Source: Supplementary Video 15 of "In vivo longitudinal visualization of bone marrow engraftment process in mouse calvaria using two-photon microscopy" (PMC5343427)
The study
The authors glue a small glass window onto the skull of mice so that the same bone marrow cavities can be imaged repeatedly for about 4 weeks. Wild-type C57BL/6 mice were lethally irradiated, then injected intravenously 24 h later with whole bone marrow cells from DsRed-expressing donor mice.

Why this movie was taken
It is one of a set of time-lapse recordings made at different days after transplantation to look at cell behaviour; this one is day 13. It is a live, anaesthetised mouse, two-photon microscopy, one fixed depth, single panel. Red: transplanted donor cells (DsRed); recipient cells carry no DsRed. Green: FITC-dextran injected into the blood to label the vasculature. Blue: bone collagen (second-harmonic signal). The methods give 0.2 frames per second (5 s per frame) and 70 frames per session; this file has 61, so its exact time span is unsure. Small fields are stated as 258 µm wide. No clock or scale bar is printed.

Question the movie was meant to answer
At this stage after transplantation, do cells in the marrow cavity and its vessels move over a few minutes, and if so which ones, where and how?

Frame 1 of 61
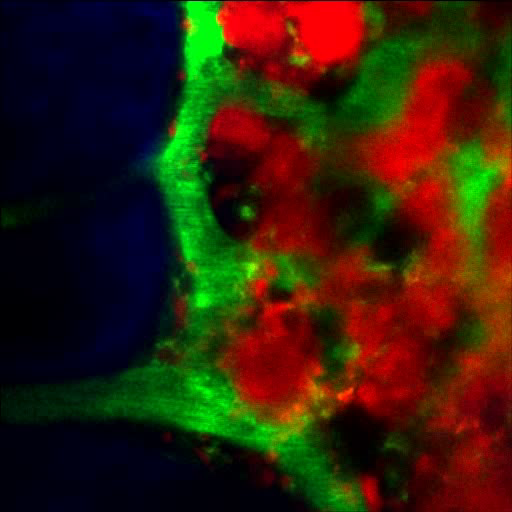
This is a marrow cavity in the skull of a living mouse, where blood is being rebuilt from transplanted cells. Irradiation destroys most of the host's blood-forming cells. In transplanted marrow generally, donor stem and progenitor cells leave the blood through thin-walled sinusoids, settle among stroma, endothelium and bone surface, and proliferate; their mature progeny cross back into the vessels.

By day 13, DsRed donor cells already fill much of the cavity. They form dense masses tens of micrometres across, too large for typical single marrow cells and so probably packed clusters, perhaps grown from local founders. Small donor-derived bodies also dot the narrow border between vessel and bone.

FITC-dextran fills a wide vessel hugging the collagen-rich bone and joining a branch that enters through a gap in the bone, so these vessels are perfused. Fine streaks across the lumen probably come from unlabelled blood cells passing during the scan. Weaker dextran signal between clusters could be out-of-focus sinusoids or leaked dye, since irradiation makes sinusoids leaky. Rounded spaces lacking both labels may be adipocytes, common in irradiated marrow, or unlabelled host cells.

The recording asks whether donor cells crawl, stay put or travel in blood over minutes; one frame cannot yet tell.

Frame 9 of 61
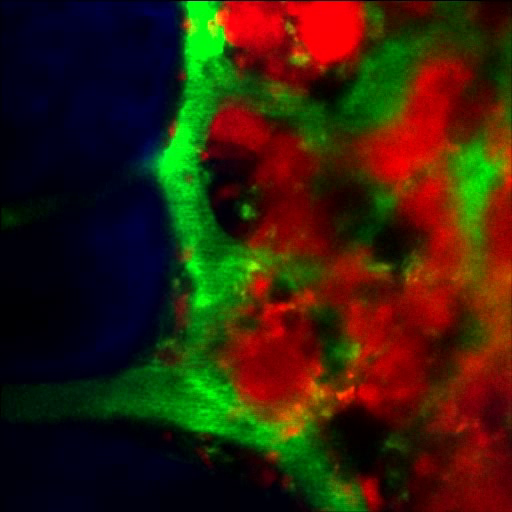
The donor cells are sorting by how strongly they are held: those in the marrow tissue keep their place, while DsRed bodies in the perfused vessels either pass or stop. Over about 40 s at the stated rate, the dense masses keep their outlines, as expected for packed clusters that grow over hours to days.

In the bone-lining vessel, some small DsRed bodies are visible for only one or two frames. One lights up near the upper end, then one sits against the bone-side wall, then a fainter one lies slightly further along at the bend. If these are the same cell, it covers roughly 55 µm in the first step, about 11 µm/s, too fast for crawling and probably slower than free flow, so a leukocyte rolling on endothelium is likely; separate cells would look the same at this frame rate.

Two other donor bodies arrive within the first 25 s and stay. One settles at the bone-side wall opposite the side channel between clusters, and one near the upper end beside the marrow-side wall, where it hardly moves for 20 s. They are probably leukocytes arresting on the endothelium.

One dim body within the lumen outline and a brighter one at its marrow-side wall are present throughout, probably adherent or just outside the endothelium. No cell is seen crossing the wall.

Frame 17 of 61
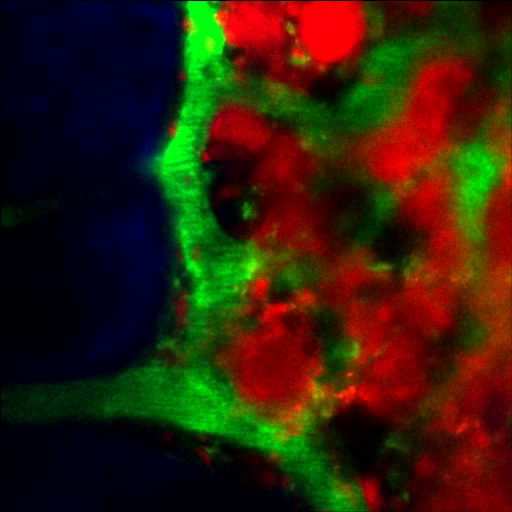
Donor cells that had stopped on the vessel wall are now creeping along it, a third behaviour between passing in the blood and being fixed in the tissue. The body at the bone-side wall, opposite the side channel, has been there for about 50 s at the stated rate. It then shifts inward in small steps, about 4 µm over 15 s, leaving dextran in its former place and a separate, unmoving body at the outer edge. The small, continuous steps make one cell moving more likely than replacement.

The body near the upper end creeps about 8 µm down the vessel in 35 s, near 13 µm/min. Both speeds are far too slow for free flow and close to the roughly 12 µm/min known for monocytes patrolling microvessels (PMC5742122). These are probably leukocytes crawling on the endothelium, though their type is not labelled and the cells may be on the wall above or below the lumen's middle.

At the junction with the branch through the bone, a round, dextran-excluding body about 8 µm wide shows in a single frame with a dim reddish centre. It is probably a leukocyte slow enough to be imaged whole, unlike the streaks of faster blood cells.

The dense donor clusters and rounded unlabelled spaces stay put, and no cell visibly crosses the wall.

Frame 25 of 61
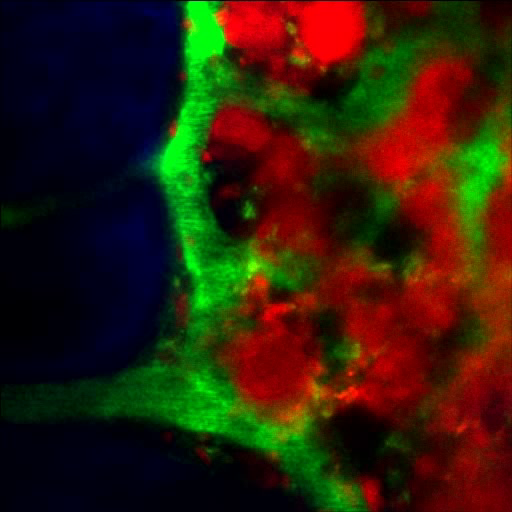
The crawling donor cells keep moving along the endothelium while others pass in the blood. The cell that left the bone-side wall stays just inside the lumen and creeps about 7 µm toward the bend. The one near the upper end moves about 9 µm the opposite way, down to the mouth of the upper side branch. Crawling both up and down one vessel fits active migration better than drift with the flow; patrolling monocytes in other microvessels move with or against it (PMC5742122), but these cells are not identified.

Other donor bodies still come and go. In one frame, two DsRed bodies appear within the vessel outline: one at the bone-side wall by the bend, the other, about 8 µm wide, in the branch junction beside a dense cluster. Both are gone within two frames, about 10 s, so they probably are leukocytes in transit or briefly touching endothelium, not engrafting.

A dim, cell-sized body is present through most of the interval in the broad dextran-filled space between the upper clusters and shifts about 5 µm. This favours a perfused sinusoid with a slow or adherent cell over leaked dye, though a cell lying above or below is possible.

The dim body at the bend and the brighter one at the marrow-side wall have not moved, and the clusters hold their places.

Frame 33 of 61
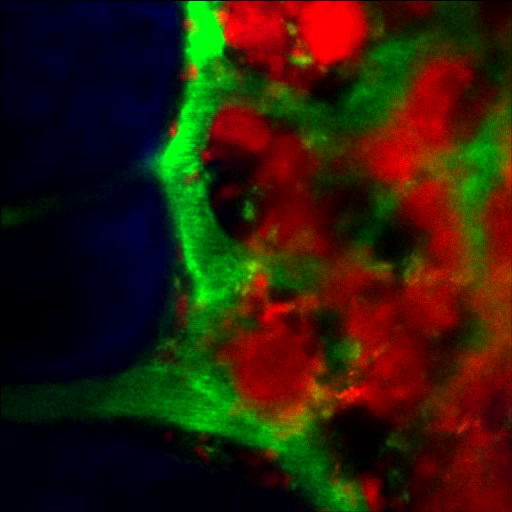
Blood content shifts in a vessel deeper in the marrow, and a new donor cell starts rolling along the bone-lining vessel. In the deeper vessel, between donor clusters, the upper part of the dextran patch dims first, so the brightest point moves roughly 13 µm along the lumen, away from the upper cluster, and then the rest fades. Relative to the neighbouring donor cluster the dye falls by about 30% within some 20 s at the stated rate, while the clusters stay in place, so a focus shift is unlikely. A plasma-rich pocket was probably replaced by blood crowded with unlabelled cells, which exclude the dye. Such change within seconds fits slow, uneven flow through a perfused sinusoid and argues against leaked dye, though neither flow nor cells are resolved directly.

In the bone-lining vessel, a DsRed cell appears just above the bend beside the fixed body on the marrow-side wall. It moves about 12 µm down the vessel in 10 s and reaches the dim body at the bend, which makes that spot look redder. At about 1 µm/s it is probably a slowly rolling leukocyte.

The cell crawling near the bone-side wall opposite the side channel is last seen about 130 s after it arrived; it may have let go or left the focal plane. Another DsRed body shows briefly at the bone-side wall near the upper end. No donor cell visibly crosses the wall.

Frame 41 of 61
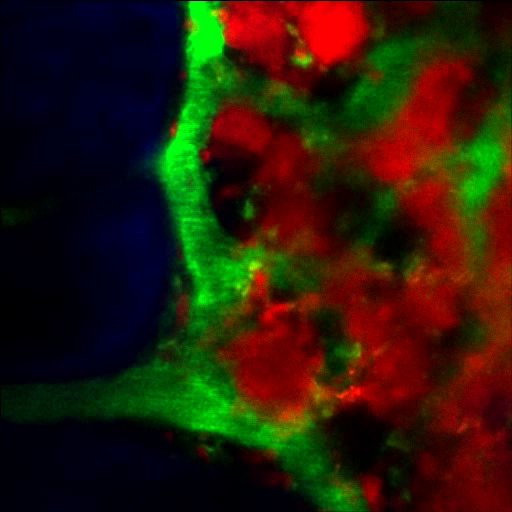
A donor cell rolls slowly along the endothelium while the engrafted clusters stay put. The cell that had reached the bend separates from the dim adherent body and follows the marrow-side wall for about another 20 µm, visible in nearly every frame until it is lost beside the rounded unlabelled space. Over its whole track it covers about 33 µm in 40 s at the stated rate, or 0.8 µm/s. That is several times faster than the crawling cells seen earlier and far slower than free flow, so slow rolling is likeliest. The dim body it passed remains in place.

Other contacts are brief. The donor body touching the bone-side wall near the upper end is gone one frame later. Later, a bright DsRed body about 9 µm wide appears just above the bend, overlapping the dextran beside a smaller body that stays at the outer wall. It too is gone by the next frame, so it is probably a passing leukocyte.

At the side-channel mouth, a fixed donor body is extending toward the vessel; its tip advances about 3 to 4 µm, slowly enough for a cell changing shape in place.

In the deeper sinusoid, the dextran recovers most of its loss and stays bright, as expected if plasma-rich blood returned in uneven flow. No cell visibly enters or leaves the marrow tissue.

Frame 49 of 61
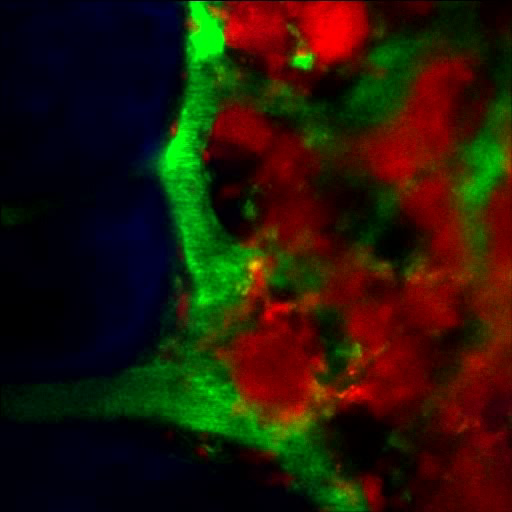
Donor cells gather at the mouth of the side channel while the engrafted clusters hold still. A DsRed cell at the marrow-side wall, beside the rounded unlabelled space, drops about 20 µm in 5 s at the stated rate, then slows to 5 and then under 3 µm per frame as it nears the mouth. It is probably a rolling leukocyte slowing toward arrest. As it disappears, DsRed overlapping the dextran at the mouth jumps, so it may have lodged there. The fixed donor body at the mouth also extends about 5 µm more toward the vessel and could supply the same overlap.

Between two upper clusters, a compact dextran spot about 10 µm across nearly doubles in brightness over about 20 s, while the DsRed in it falls by almost half. The clusters keep their outlines. A donor cell probably moved out of a narrow vessel there and plasma took its place, or the vessel refilled beside it. A phagocyte taking up dextran would more likely brighten over minutes and keep its DsRed.

A bright donor body shows for one frame at the bend, another brief contact, and a DsRed-tinged patch lies within the lower end of the vessel. The deeper sinusoid stays well filled relative to its neighbours. All signals, including bone collagen, are now fading together, so absolute brightness no longer reports blood content. No donor cell visibly crosses a wall.

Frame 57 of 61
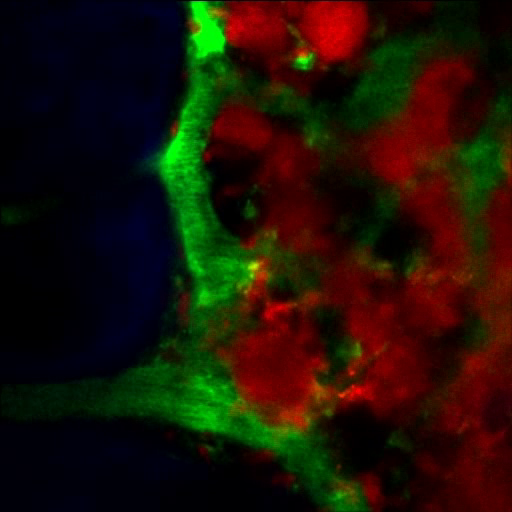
Plasma thins again in the marrow's deeper sinusoid, while the donor overlap at the side-channel mouth lasts. In the sinusoid the dextran begins to fall at the start of this interval and, over about 25 s at the stated rate, drops by roughly a third relative to the neighbouring donor cluster; it then levels off. The clusters keep their outlines and other vessels dim only about as much as the tissue around them. Blood rich in dye-excluding cells has probably replaced plasma here, which supports slow, uneven flow. The field as a whole is losing signal: bone collagen, which blood cannot affect, is down to half its starting level. The weaker dye elsewhere, including much of the fading in the side channel, is therefore not evidence about blood.

At the side-channel mouth, the overlap of DsRed and dextran has now persisted for more than a minute. This favours a lodged cell, or the extended fixed donor body lying against the vessel, over a passing one. The DsRed-tinged patch in the lower vessel is also still there, so it may be adherent.

At the marrow-side wall above the bend, a dark spot about 5 µm wide lasts several frames, perhaps an unlabelled blood cell held briefly on the endothelium. No donor cell visibly crosses a wall or leaves a cluster.

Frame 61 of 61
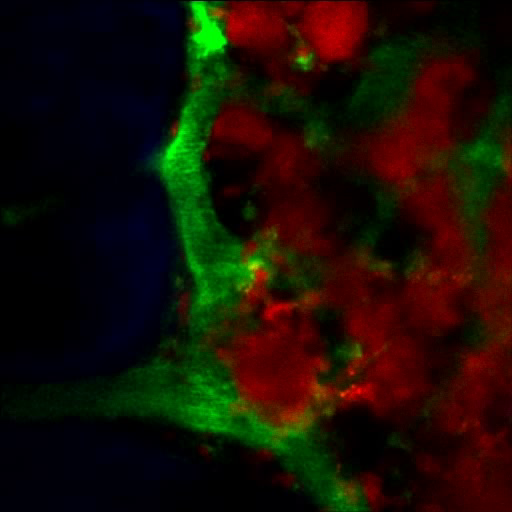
A small DsRed body is probably moving into the side channel, away from the main vessel. It separates from the lodged cell at the channel mouth and shifts roughly 8 µm toward the marrow in about 20 s at the stated rate, far more than the tissue drifts. That is faster than the crawling cells and far too slow for free flow, so a leukocyte rolling or edging through sluggish blood is likeliest. Different cells lighting up in sequence would look similar, and no wall is resolved that would show whether it leaves the blood.

The overlap of DsRed and dextran at the mouth persists, again favouring a held cell or a fixed donor body lying against the vessel, as does the lasting patch in the lower vessel. A faint DsRed body appears at the upper bone-side wall only in the last frame, probably another brief contact. The deeper sinusoid darkens only in step with the whole field, collagen included, so its blood content has probably not changed further.

Over this recording, donor-cell motion is seen in or beside vessels, as brief contacts, slow rolling and crawling, while the dense clusters stay fixed.

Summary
Blood-borne traffic and wall crawling continue beside an established donor graft. Over about 5 min at the stated rate (the true span is uncertain), dense DsRed masses remain in place between perfused vessels. In transplanted marrow generally, settled progenitors proliferate and mature progeny enter the blood through sinusoids.

Donor cells in the bone-lining vessel behave in three ways. Some are visible for one or two frames, probably touching or rolling on endothelium. Two arrive by frame 5 and creep along or near the wall for about 1.5 to 2 min at roughly 8 to 13 µm/min, one down the vessel and one partly up it. One rolls about 33 µm along the marrow-side wall between frames 31 and 39, near 0.8 µm/s. Another slows toward the side-channel mouth between frames 42 and 46, where DsRed overlapping dextran then jumps and persists.

Relative to the neighbouring donor mass, dextran in the deeper sinusoid falls by about 30% at frames 28–32, largely recovers by frames 37–40 and falls again at frames 49–54, which fits uneven plasma and blood-cell content. All channels, including bone collagen, lose half or more of their signal by the end, mostly after frame 45, so late dimming by itself reports the imaging and not the blood.

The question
Yes, cells in and beside vessels move over a few minutes, while the dense donor masses hold their places apart from drift of under 1 µm (compare frames 1, 33 and 61). Brief donor contacts are seen at frames 5, 22, 33, 40 and 47; crawling through frames 5–31 opposite the side channel and 6–26 near the upper end; slow rolling in frames 31–39; and a shift of about 8 µm into the side channel by frame 61. Streaks across the lumen suggest unlabelled blood cells in faster flow. The crawling speeds match those of monocytes patrolling microvessels in other organs, about 12 µm/min (PMC5742122), but the cell type is not labelled here. At 5 s per frame and one depth, single-frame bodies cannot be linked reliably, and a cell that vanishes may have detached or left focus. No cell visibly crosses a wall, and slow movement of individual cells inside the masses could be missed.

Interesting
1. Several donor masses are smooth and round, about 35–45 µm wide if the field is 258 µm. They are probably packed clusters: at what looks like the same site on day 9, the authors' other movie shows a mass at the vessel junction studded with brighter cell-sized bodies. A single megakaryocyte remains possible for the smoothest ones. Confidence is moderate; a z-stack with nuclear and CD41 labels would decide.

2. A fixed donor body at the side-channel mouth extends about 8 µm toward the vessel between frames 33 and 47, and a rolling cell arrives there as the DsRed–dextran overlap jumps. The donor body may be reaching toward or into the vessel, a cell may have lodged, or a donor phagocyte may hold dye. Confidence is low to moderate; an endothelial label with faster z-stacks, and imaging after the dye clears, would distinguish them.

3. Two donor cells crawl in different directions in the same vessel. If flow runs one way there, at least one moved against it for part of its track, as patrolling monocytes can. Confidence is moderate for crawling and low for identity; a monocyte reporter and a direct flow measurement would test this.

